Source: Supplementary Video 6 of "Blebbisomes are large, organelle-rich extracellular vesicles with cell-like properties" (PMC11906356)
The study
The authors study extracellular vesicles, the membrane-enclosed packages that cells release. They film cultured human and mouse cells, normal and cancerous, to learn how very large vesicles arise, what they contain and how they behave.

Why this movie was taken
It follows living cells on a flat substrate together with their mitochondria. Grey is differential interference contrast (DIC, transmitted light), which shows cell outlines and surface relief. Yellow is MitoTracker-Red, a mitochondrial dye, imaged by epifluorescence, so thick or out-of-focus regions can look like a bright blur. It is a single panel with the two channels overlaid. The caption names no treatment and does not give the cell line. The field is 168 × 92 µm and the movie covers 3.8 h; the frame interval is not stated and no clock is printed. A magenta arrowhead added by the authors marks the place they want the viewer to watch.

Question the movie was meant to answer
How do the cells and their edges change shape over time, does anything become separated from a cell and, if so, how, and where are the mitochondria meanwhile?

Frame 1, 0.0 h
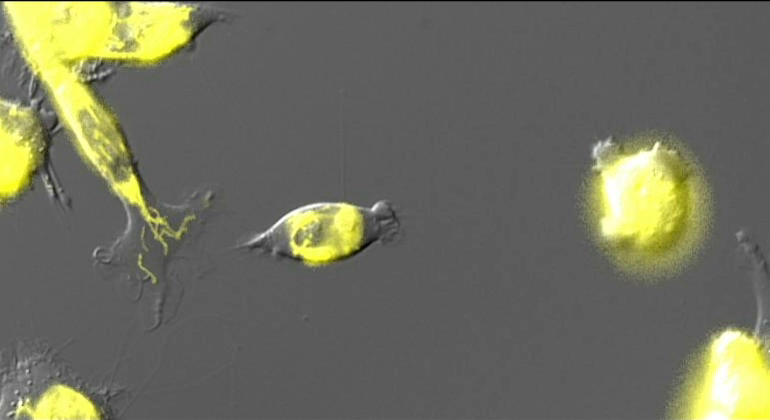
These are adherent, probably migrating cells, whose shape reflects a balance between actin-driven protrusion at the front, adhesion to the substrate, and myosin contraction that pulls in the rear. When a trailing part stays stuck while the body moves on, it is drawn into a thin tether that can retract, or break and leave cytoplasm behind. Mitochondria travel mainly along microtubules, so whether they enter a protrusion helps decide what any detached piece would carry. MitoTracker loading depends on mitochondrial membrane potential, and the movie can therefore show which regions contain labelled mitochondria.

At the start the cells are in different states of spreading. One elongated cell ends in a thin, fan-like, branched lamella, and a few separate thread-like mitochondria reach into it from the crowded cell body while its outer margin stays free of them. A small spindle-shaped body nearby has a tapered end and a ruffled or blebbed end, both without mitochondria; the dark area among its mitochondria is probably a nucleus. The isolated cell is rounded and thick, with surface ruffles, so its out-of-focus glow hides mitochondrial detail. Its neighbour extends a slender, knob-tipped process with no detectable mitochondria, perhaps a retraction tail. No separation is visible yet.

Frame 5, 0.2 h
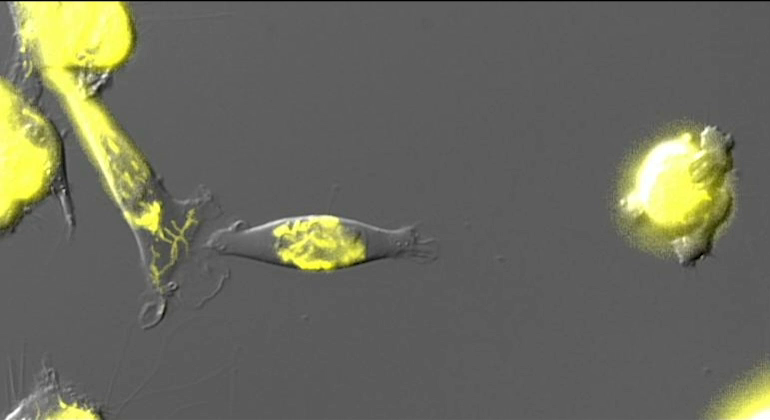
The spindle-shaped body is spreading by pushing out both ends, lengthening from roughly 35 to 50 µm in about ten minutes. Actin-driven protrusion gripping new substrate would explain this: its ruffled end has become a flatter tip with fine fibres, and the opposite end has reached the elongated cell's lamella. Its mitochondria stay in the middle and now resolve as a tangled network, so both extensions remain free of label. No clear nucleus-sized gap persists among them, so the earlier nuclear call is now uncertain.

The elongated cell's lamella has narrowed and folded, with a rounded, loop-like swelling at its tip. Branched mitochondria now lie closer to that edge, probably because the margin pulled back around them. The rounded cell shifts and forms new ruffles or blebs, largely without mitochondria. Its neighbour has mostly left the field along with its process, leaving no obvious fragment. No separation is visible.

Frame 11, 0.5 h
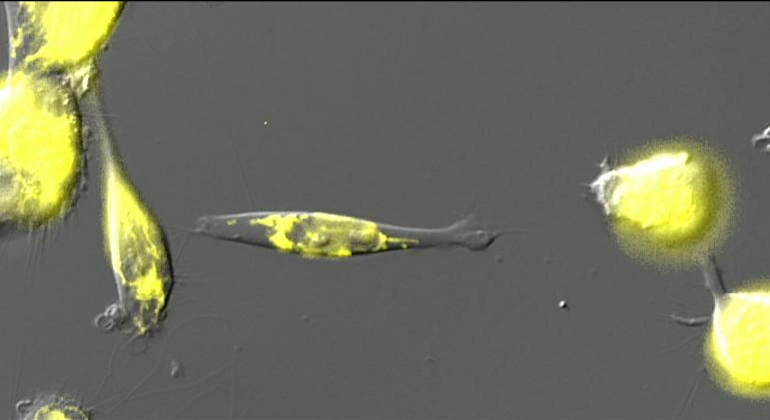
The elongated body is pulling away from the cell cluster it joins: its broad, mitochondria-filled upper arm has thinned to a slender, nearly label-free neck while its mass has gathered into a teardrop. Contraction of the neck against a fixed attachment could do this. Its lamella first ruffled, then collapsed into small blebs, and the branched mitochondria that had spread through it are now packed near that end. Earlier notes treated this body as a separate cell, but it could be a lobe of the cluster cell. No nucleus is clear in it, and the neck is still intact.

The spindle-shaped body has stretched to about 65 µm, mostly at the end away from the teardrop. A mitochondrial strand now enters that extension, and a small labelled piece has also appeared in the end facing the teardrop, while both tips stay unlabelled. A smooth oval with rounded inclusions, probably a nucleus with nucleoli, supports the first nuclear call.

The rounded cell has swapped its broad ruffles for a spiky front facing the spindle. Its neighbour has come back into view and extends a mitochondria-poor process toward it.

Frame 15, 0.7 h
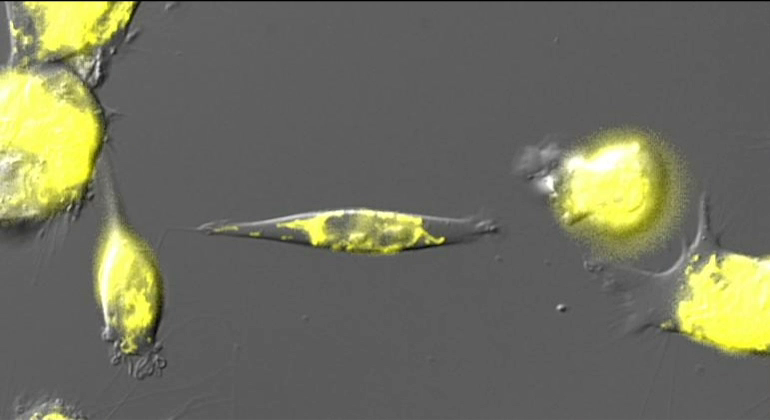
The spindle-shaped cell is moving its contents along itself while its ends stay in place. Its length holds near 65 µm, but the nuclear region and the mitochondria around it have shifted about 8 µm toward the rounded cell. That end has thickened and lost its forked tip, while the opposite end has tapered, with a fine fibre beyond it. Mitochondrial strands now reach farther into this tapering end, close to its tip, where only one small labelled piece had been. They may have been left behind as the body advanced, or carried there along microtubules.

The teardrop has shortened and thickened, leaving more of its neck unlabelled. Blebs or curled membrane loops now crowd its free end, consistent with contraction and lost adhesion. The neck still reaches the cluster, and no separation is visible.

The rounded cell has advanced about 10 µm behind a ruffle lifted out of focus. Its neighbour has spread a broad, nearly mitochondria-free lamella; the concave edge is probably a contractile actin arc strung between adhesions.

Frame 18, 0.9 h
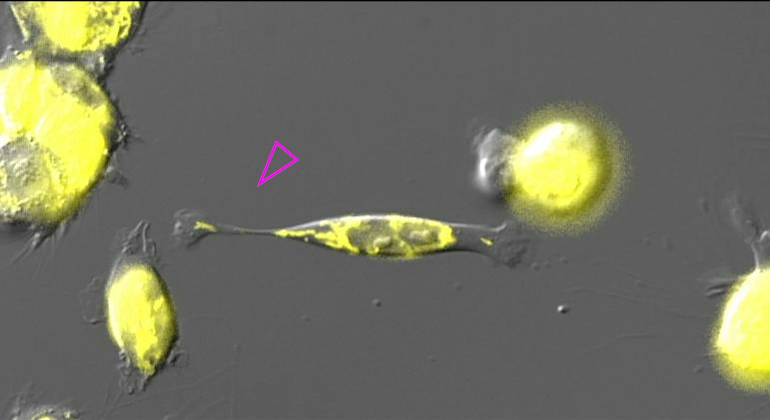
The spindle-shaped cell is drawing one end into a tether between two anchored feet, at the place the authors mark. It has lengthened to about 77 µm as both ends spread into ruffled pads. Its nuclear region has moved another 6 µm or so toward the rounded cell, while the trailing cytoplasm has thinned to a neck roughly 1-2 µm wide. Opposed traction by the two pads would explain this. Mitochondria now sit in the trailing pad beyond the neck, with only a faint trace inside it, so a break here could leave them behind. The neck is still continuous. Two mitochondria-free ovals now appear in the cell body, either two nuclei or one lobed nucleus.

The teardrop has separated from the cluster: its neck is gone and ruffled membrane caps both ends. Whether the neck snapped or its contact let go is not visible, nor is a nucleus, so it could be a whole cell.

The rounded cell has advanced about 12 µm, while its neighbour has withdrawn its lamella, leaving fine retraction fibres.

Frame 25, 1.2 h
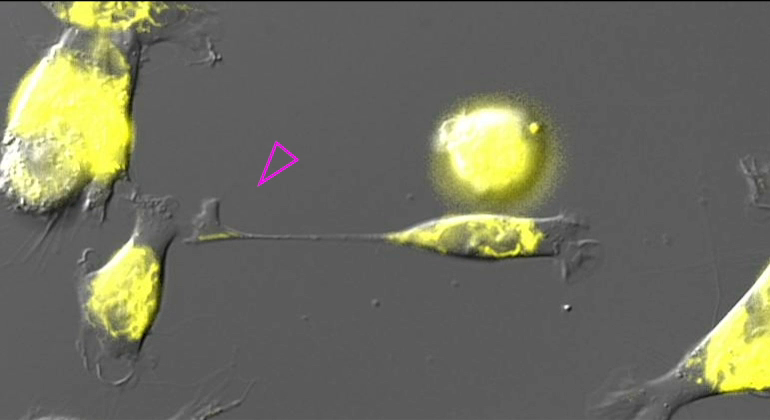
The spindle-shaped cell is now migrating toward its leading pad and paying out the tether behind it. In about 20 minutes its body has advanced 20-24 µm, well beyond its earlier steps, and its front pad about 16 µm, while the trailing foot has barely moved. This favours front-led traction against a fixed rear adhesion over my earlier idea of two pads pulling apart. The tether has roughly doubled, from 14 to 32 µm, and is about 1 µm wide and still continuous. No mitochondria are detectable along it, yet a labelled strand remains in the foot, now cut off from the main network by that label-free stretch. The foot also raises a small new protrusion, so its actin is probably still active.

The former teardrop now spreads a mitochondria-poor lamella toward the foot. Its mitochondria resolve as a network, but a nucleus is still unproven. The rounded cell has moved about 14 µm as its ruffle shrank, and a small labelled bead sits at its edge; whether it is attached is unclear.

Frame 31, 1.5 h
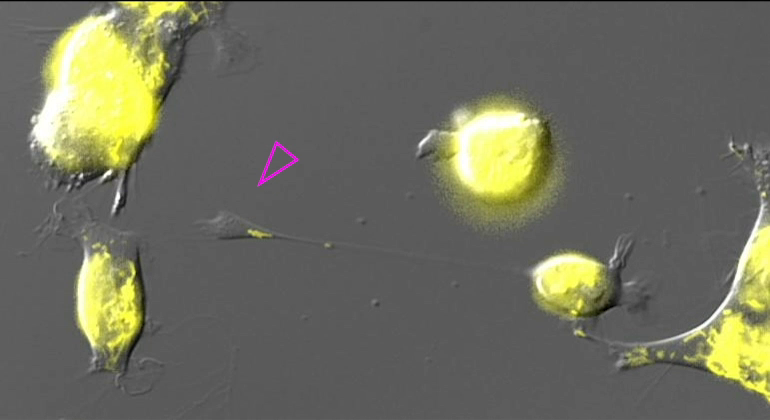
The migrating spindle cell is now pulling up its rear and rounding, and the tether pays for it. The cell's rear edge moved about 31 µm but its front only about 11 µm, so the body shortened from roughly 34 to 19 µm. Myosin contraction, rather than front traction alone, probably drove this. The tether stretched to nearly 60 µm, mostly late as the body rounded, and is now very faint, yet it still runs as one unbroken line from the foot to the body.

The foot stays anchored, its protrusion flattened into a small fan. Its mitochondrial strand has shortened and moved several micrometres toward the tether, where a small labelled bead now sits. A mitochondrion may have been pulled or transported out, so the tether is no longer label-free.

The former teardrop touched the cluster again and then withdrew, which shows such contacts can release. The labelled bead stayed put as the rounded cell shifted away, so it was not firmly attached; the returning cell now covers its position.

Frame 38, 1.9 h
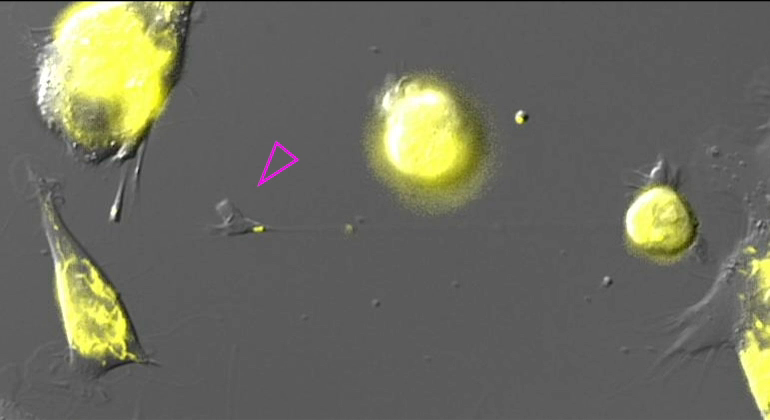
The migrating cell is still reeling out its tether, which swung into line with the shifting body while staying straight. This shows that it was taut and attached at 1.7 h. The body then rounded further and advanced another 12 µm or so, leaving a gap of nearly 80 µm. The tether dims toward it but can still be followed as one straight line across the gap, so it has probably thinned or left the focal plane rather than broken.

The labelled bead ran about 13 µm toward the body, then back about 9 µm toward the foot, in images about ten minutes apart. Bidirectional motor transport could explain this, as could sliding of tether material; recoil after a break is unlikely while the tether still spans the gap. The foot stays anchored but has contracted and raised a small ruffle, and its mitochondrial strand has compacted to about 3 µm. Its mitochondria still hold label, and it could be left behind with them.

The rounded cell has moved off again, exposing a labelled bead, probably the same one and clearly detached. The neighbour has withdrawn its long arm, leaving a fan of retraction fibres.

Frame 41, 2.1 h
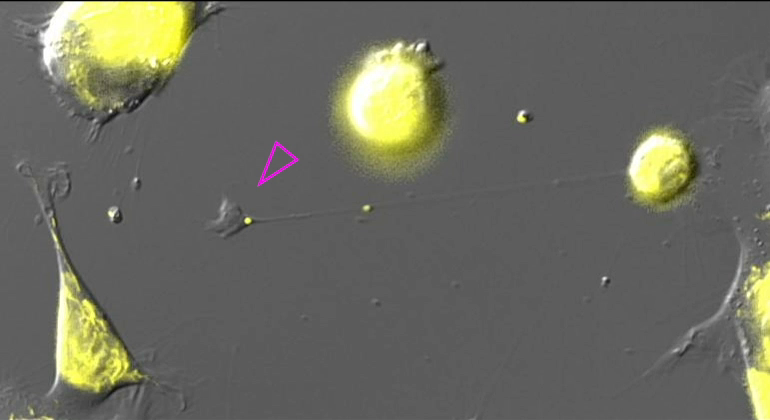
The tether is holding the foot and the migrating cell together: as the cell shifted about 11 µm sideways, the whole strand pivoted about the foot and remained straight, now spanning roughly 84 µm. Only a taut connection would follow the body this way. The labelled bead swung with the tether and ended about 6 µm farther from the foot, so it is carried by the strand. Motor transport is plausible, though stretching or sliding of the tether could contribute, and the foot's own contraction accounts for part of the change.

The foot still holds against the pull, and its mitochondrial strand has compacted into a dot at the tether's base. Rounding could reflect fragmentation or stress, but the dot keeps its label.

The cluster cell has pulled in its forked retraction fibre, leaving a rounded, faintly labelled body where the fork's tip was anchored. Faint fibres may still connect it. The former teardrop has stretched an arm, threaded with mitochondria, to a ruffled tip.

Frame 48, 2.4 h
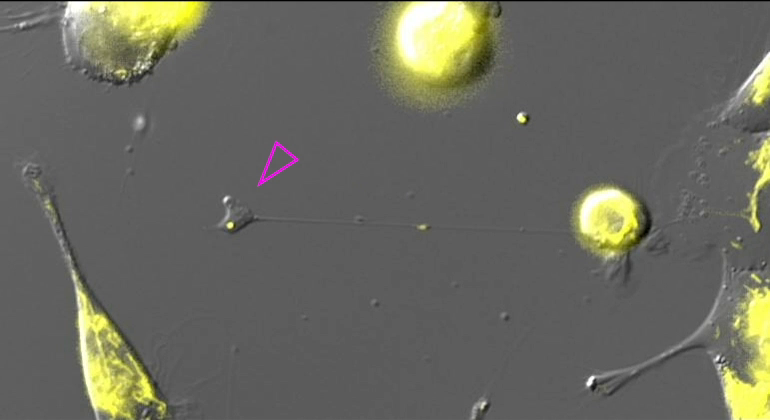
The migrating cell has turned back toward its foot, and the tether shortens with it without going slack. The gap closes from about 84 to 70 µm, yet the strand stays straight and pivots as the body swings about 16 µm back and sideways. Tether membrane and cytoplasm are probably being drawn back into the cell under tension. The body first raised ruffles beside the tether, then rounded again.

The labelled bead still moved about 12 µm farther from the foot, in two steps of roughly 7 and 5 µm. A shortening tether cannot explain this by stretching, which favours motor transport or sliding of tether material toward the body. The foot's mitochondrial dot went the other way, about 4 µm deeper into the foot, which has compacted and raised a small knob. Any break now could leave that dot behind.

The cluster cell's labelled body elongated and then left its anchorage, reeled in or lost, so my suggestion that it was left behind is weakened. The detached labelled bead has not moved.

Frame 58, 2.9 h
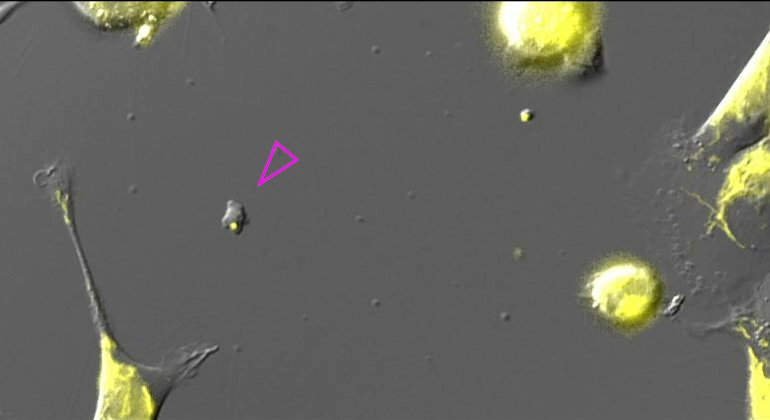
The migrating cell is still linked to its foot for most of this interval, although the tether has become very hard to see. By 2.6 h the body had shifted about 16 µm sideways, and a faint straight line carrying one swelling had pivoted with it; the line still ran from the foot to the body at 2.8 h. It may have been lifted out of focus by the rounded body, or thinned further. At 2.9 h no strand can be followed, which leaves its state open. The foot has lost the pointed corner that pulled toward the tether and become more compact, so the tension on it may have fallen.

The tether's labelled bead is no longer clear, and a blurred labelled speck about 15 µm from the body at 2.9 h is only possibly the same one. The foot, roughly 5 × 7 µm with no visible nucleus, stays anchored and keeps changing its ruffled outline, so its actin probably still works. Its dot keeps its label, which locates mitochondria without showing that they work, because a common MitoTracker Red (CMXRos) stays bound after membrane potential is lost [PMC11083894].

The former teardrop's arm has thinned to a largely label-free neck with mitochondria in its ruffled tip, repeating the earlier geometry, while the cell extends a new side lamella. The cell next to the migrating one has withdrawn its label-tipped arm. An unlabelled curled body between them is of uncertain origin.

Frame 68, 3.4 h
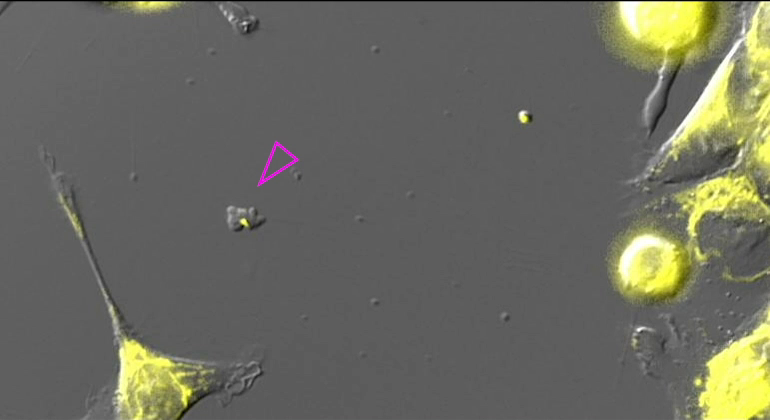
The migrating cell was still tied to its foot while it spread again. By 3.3 h it had stretched into a bipolar shape and moved about 10 µm back toward the foot, and a straight, hair-thin fibre with one swelling ran from its facing end almost all the way to the foot. The fibre lines up with the foot as the earlier tether did, so a newly drawn fibre is less likely. The cell then rounded and retreated about 14 µm, and at 3.4 h no continuous strand is clear, with perhaps a short stub at the foot; a break is likely but unproven.

At 3.1 h a small labelled dot sat at the cell's margin beside new blebs, and the labelled speck seen ahead of the cell at 2.9 h was gone. A mitochondrion may have been delivered from the tether to the body, though the two could be unrelated.

The foot first rounded to about 5 µm, then blebbed and spread again to roughly 8 × 6 µm without leaving its anchorage. Its cytoskeleton therefore probably remains active, whether or not it is detached. Its mitochondrial dot blurred as the foot rounded up but lost no total signal, so it probably moved out of focus rather than fading, and then sharpened into a short curved piece.

The other rounded cell moved about 26 µm to the cells near the migrating one and now has a swollen, mitochondria-free process. The former teardrop keeps its neck, while mitochondria enter its side lamella.

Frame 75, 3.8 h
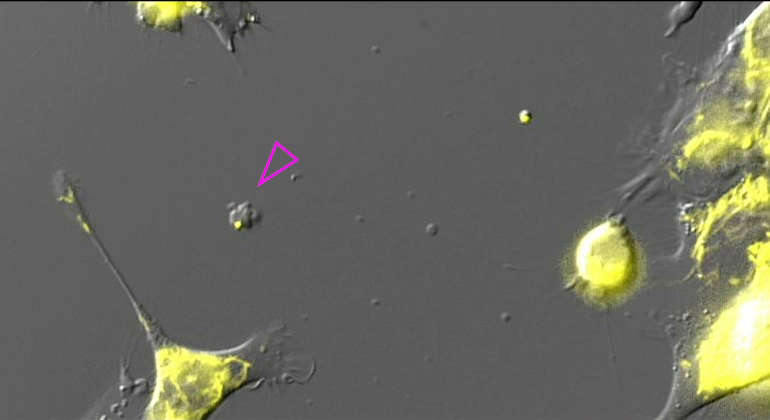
The foot now behaves as an independent cytoplasmic remnant, although its final break was never caught. The migrating cell was still round at 3.6 h; by 3.8 h it had shifted some 10 µm toward the foot and re-formed short, mitochondria-free attachments. No strand can be followed across the roughly 65 µm gap. A short fibre facing the foot ends far from it; it already lay there at 3.6 h, where the cell's bipolar end had been, so it is probably a retraction fibre left on the substrate rather than a new protrusion.

The foot rounded, then blebbed again at its anchorage, and its mitochondrial piece compacted into a dot near the margin. Repeated blebbing suggests active cortical contraction. The persisting label shows that mitochondria remain inside, but not that they are still polarised.

The former teardrop shows the contrast: as its body advanced about 8 µm, its narrow arm kept its length and its tip was drawn along, probably because that tip adheres weakly. The tip's mitochondrial strand split into separate pieces, but the neck remains continuous. The other rounded cell has moved out of view, leaving only the tip of its swollen process in the field, while the detached labelled bead stayed put, still labelled.

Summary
These adherent cells change shape through protrusion, substrate adhesion and contraction; when a rear attachment outlasts the body's advance, cytoplasm is drawn into a tether. The spindle-shaped cell spread from about 35 to 65 µm by 0.5 h, with its ends at first free of labelled mitochondria. Labelled pieces then entered the trailing end (0.4-0.7 h), which thinned to a neck at 0.9 h. The body migrated away and rounded, stretching the tether to nearly 60 µm at 1.5 h and 84 µm at 2.1 h, while the anchored foot kept a mitochondrial strand that compacted into a dot. The tether pivoted as a straight line with the body, which shows that it was taut and continuous, and it shortened as the body turned back by 2.4 h. It then became very faint but still joined foot and body at 2.6-2.8 h, and a fibre on the same path was seen at 3.3 h. By 3.8 h the foot was a small blebbing remnant, still labelled, about 65 µm from its cell.

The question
The movie answers partly. It clearly shows the route: a mitochondria-containing trailing end (0.7 h) stays anchored while the body leaves, joined only by a thin tether (1.5 to 2.8 h). At 3.8 h the foot sits alone with a labelled dot and no detectable link, so it very probably separated. The break was not caught; it most likely fell after 3.3 h, as the body retreated, and by about 3.6 h. Its mechanism (snapping, pinching or retraction) remains open, and a link too thin for DIC is possible. Most mitochondria stayed with the cell body. A few remained in the foot, and one labelled bead travelled along the tether. Other cells' arms mostly retracted or stayed attached. The remnant fits the large, blebbing, nucleus-free vesicles with mitochondria called blebbisomes [PMC12540046], though this one is small and its lack of a nucleus is judged from DIC alone.

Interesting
First, the foot rounded, spread and blebbed repeatedly at 2.9-3.8 h with no visible nucleus. Local actomyosin may persist without the cell body, though blebbing could also mean injury or dying. It did not collapse into a faint ghost, as a vesicle given the drug raptinal does in another movie of this study, but it was followed only briefly, in images about ten minutes apart. I am confident of the shape changes, but not of their cause. Actin and nuclear markers, myosin inhibition and a viability dye would test this.

Second, the tether's labelled bead moved both ways (1.5-1.9 h), then about 12 µm toward the body even as the tether shortened (2.4 h), and a labelled dot later appeared at the body's edge (3.1 h). Microtubule transport could sort mitochondria between cell and foot; moderately sure of the movement, less of its cause, since sliding membrane could carry the bead and the later dot may be another one. Tubulin and membrane markers, with nocodazole, would separate these.

Third, the foot's mitochondrial strand became a dot, briefly blurred and curved, then a dot again. The blur was probably focus, since the total label did not fall. The compaction could reflect fission, stress or simple crowding; I am unsure. The retained label does not prove function, because MitoTracker Red CMXRos binds mitochondrial proteins and stays after potential is lost [PMC11083894]; the exact dye here is not stated. A reversible potential dye such as TMRM and a matrix reporter, with an uncoupler control, would test this.

